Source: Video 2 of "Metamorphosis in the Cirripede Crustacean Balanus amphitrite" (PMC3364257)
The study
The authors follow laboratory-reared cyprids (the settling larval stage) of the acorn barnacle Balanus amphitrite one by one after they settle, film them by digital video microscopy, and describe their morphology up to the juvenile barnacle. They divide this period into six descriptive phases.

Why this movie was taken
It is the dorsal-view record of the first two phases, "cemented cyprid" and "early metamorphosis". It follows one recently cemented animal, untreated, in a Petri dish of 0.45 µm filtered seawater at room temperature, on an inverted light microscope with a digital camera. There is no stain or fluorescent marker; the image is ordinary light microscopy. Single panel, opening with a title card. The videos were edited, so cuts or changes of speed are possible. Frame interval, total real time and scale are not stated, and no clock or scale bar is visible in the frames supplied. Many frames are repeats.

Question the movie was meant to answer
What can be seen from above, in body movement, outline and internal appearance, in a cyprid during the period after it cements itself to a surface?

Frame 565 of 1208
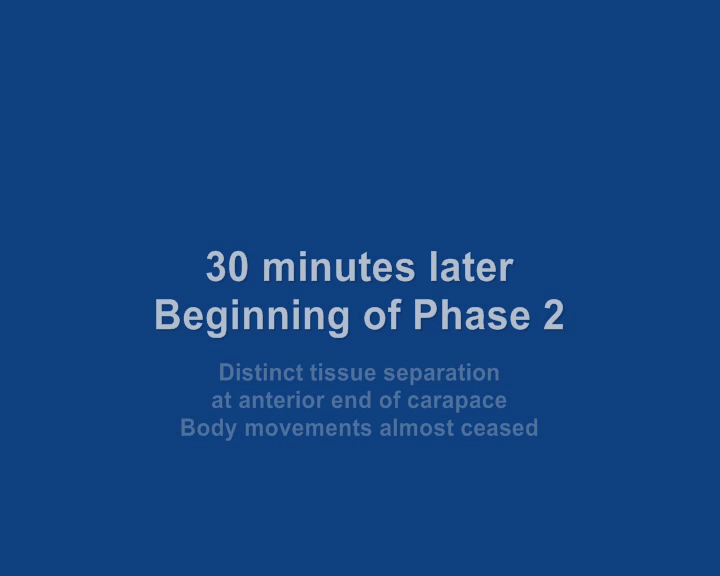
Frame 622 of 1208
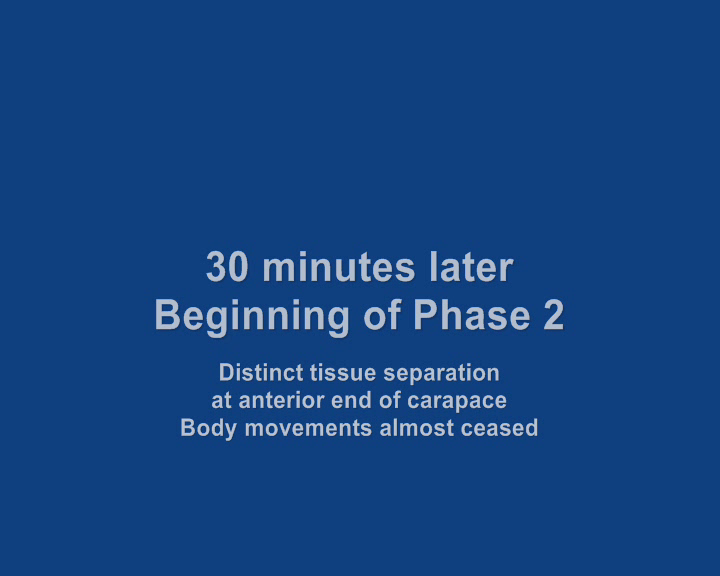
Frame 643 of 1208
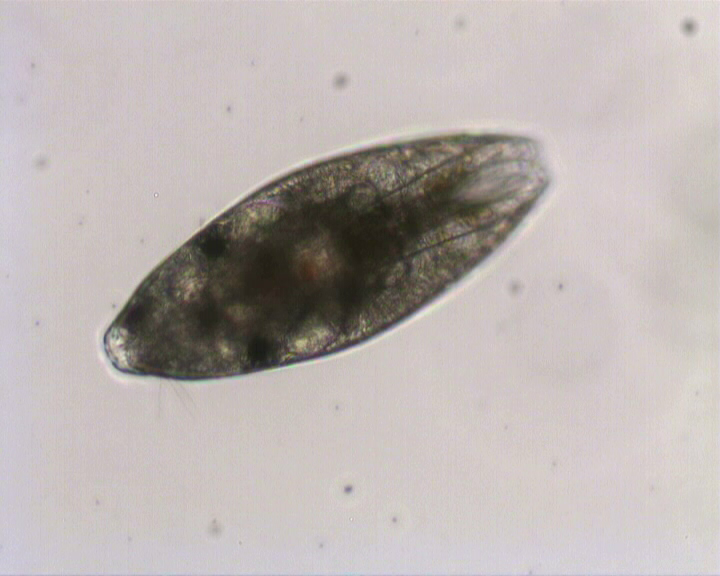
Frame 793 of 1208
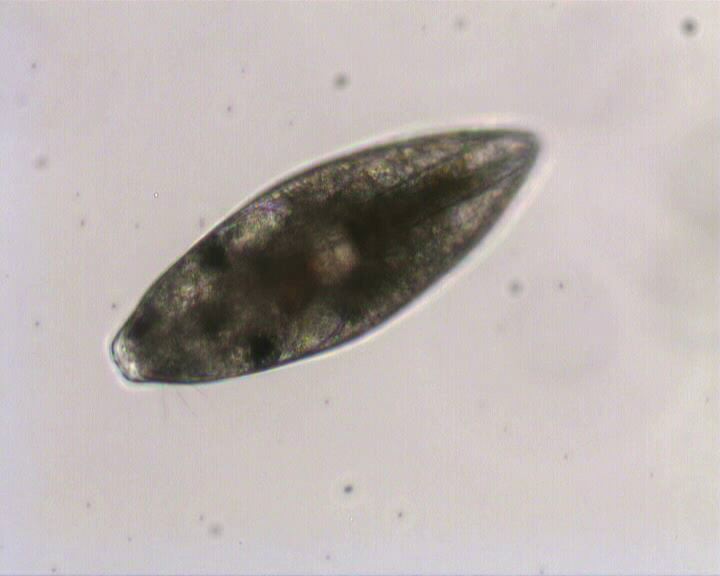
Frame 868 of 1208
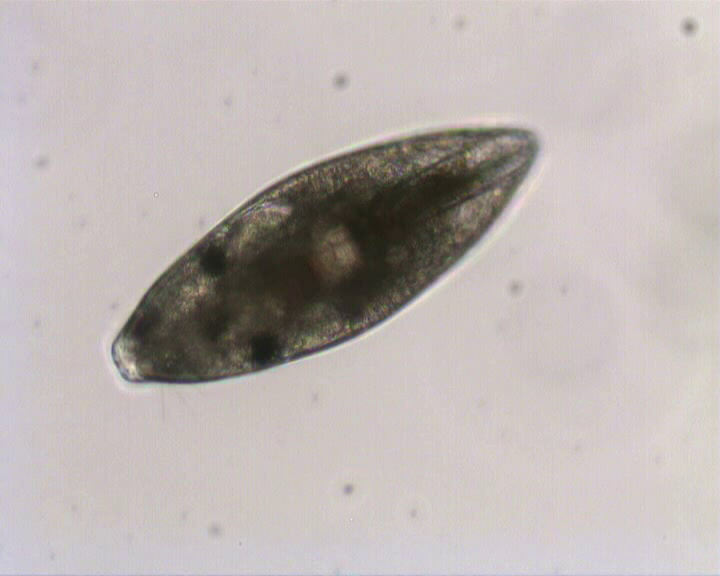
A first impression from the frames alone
The limbs are withdrawn and the rear mantle margins converge before movement stops entirely. The limbs trail outside the carapace at 544. At 643 a pale, streaked bundle lies inside the rear, framed by two dark margins. By 793 the margins have come together and the rear is pointed, while the body still swings slightly. The closed pose then persists. This order suggests a late muscular act that seals the mantle cavity before muscle use ends. Passive relaxation of the trunk is an alternative.

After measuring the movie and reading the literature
A settled barnacle larva shuts its shell rear
In one glued-down barnacle larva, filmed once with its swimming legs already tucked inside, the rear of the shell went from blunt and gaping to narrow and pointed while the body made its last clear swing.

What is untested comes first. No muscle was imaged, no relaxant or tracer was used, and one closure was filmed in one animal. Cause, function and generality are therefore inference.

A cyprid's carapace is a folded, two-sided shell from which the swimming legs can be extended. In the Phase 1 views inspected, the legs of this glued-down animal trail outside. A card announces a 30-minute gap, and at 643 the legs lie inside a blunt, gaping rear. Withdrawal therefore happened off camera; only its result is seen.

The closing is on camera. After a steady stretch (643-667) the outline near the rear tip narrows from 51 to 25 px, and the pale area inside shrinks from 1,334 to 185 px by 793, while maximum width falls only from 189 to 179. Outer edges and inner margins converge. Three controls support a real shape change: the result holds at four thresholds, heavy blurring of frame 643 does not narrow it, and a 2.8-degree swing in the opposite direction leaves the width unchanged. Against a perfectly clean reading, sharpness falls about 10%, the eyes become asymmetric late in the clip, and a still frame interrupts the event, although its outline equals 775. Real speed is unknown.

The proposed order needs correcting. The last clear swing, 6-7 degrees, overlaps the closure; afterwards the animal turns only 0.3 degrees to 868. The narrow pose is broadly kept in later clips, with a small rise in inner brightness by 868.

The likeliest explanation, inferred, is ordinary adduction of the two carapace sides by the cypris adductor. Elastic closure on relaxation is the main rival and is not excluded. Pulling by the antennular muscles fits poorly, because the paper links it to a broader body, which appears only later.

The functional claim goes too far. Nothing tests a seal. In Video S4 one Phase 3 animal has its limb bundle outside the carapace rear in the live frames inspected, so closed with limbs in is not required throughout metamorphosis. S3 and S5 show limbs mostly inside. No other movie opened shows this transition from above, so repetition cannot be judged. Nor is it the end of muscle use: the paper has antennular muscles contracting in Phase 2.

The source paper labels the opening, reports that movement ceases and draws limbs inside, but does not mention the closing. A 1998 paper on the cypris adductor in this species, known only from a reference list, could not be opened. I judge this an ordinary closure caught at an interesting time: real, modest, seen once.

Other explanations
1. Passive relaxation of the trunk or of whatever held the sides apart, with elastic recoil (about 25%). For: leg activity outside the carapace has stopped; slow drift follows the fast phase. Against: abrupt onset together with a swing. Not excluded.
2. Antennular muscles pulling and reshaping the carapace (about 10%). For: closure coincides with the return swing, and the paper describes pulling in Phase 2. Against: that pull broadens the body, whereas here it narrows; the broadening appears later (197-199 px at 1081-1207), and a swing the other way leaves the width unchanged.
3. View change: tilt, focus or splice (about 5% as the whole cause). Against: blur control and threshold check, early eye symmetry, near-constant length. For a small contribution: late eye asymmetry, sharpness loss of about 10%, and a still frame inside the event.
Separate question, compatible with 1 or the lead: routine reversible gaping and closing caught by chance, rather than a staged step. One event cannot tell these apart; I favour routine closing.

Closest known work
Nearest opened: PMC3364257, the source. Same: limbs inside in Figs 2 and 4, opening labelled, cessation of cyprid movement. Left as new: only the measured closure of the rear and its overlap with the last clear swing, n = 1.
PMC5842884 (opened at keywords): Scalpellum metamorphosis inside the carapace, juvenile adductor for the mantle aperture; no cyprid closure event in the passages read. It cites Glenner and Hoeg 1998, 'Fate of the cypris and adult adductor muscles during metamorphosis of Balanus amphitrite', which I could not open; same species and likely muscle, so priority is unchecked.
PMC10267106 (opened at keywords): coral barnacle settlement; no rear closure in the passages read.
PMC13561081 (opened at keywords): A. amphitrite cyprid appendages extend and retract in each swimming stroke, so retraction is routine; no valve closure in the passages read.

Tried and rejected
Defocus as cause: rejected by blurring frame 643. Segmentation threshold: rejected. Body swing as cause of apparent closure: a 2.8 deg opposite swing left the width unchanged. Hidden jump in the still: its outline equals 775, though a small edit cannot be excluded. Closure before the last swing: rejected, they overlap. Limb withdrawal on camera: none found. Widths from 463-544 discarded because the mask includes the limbs. The bright streak at 1075-1207 was not shown to be a reopened gape; the tip stays narrow (26-27 px). Fine lines at the rear tip in S3 could not be identified.

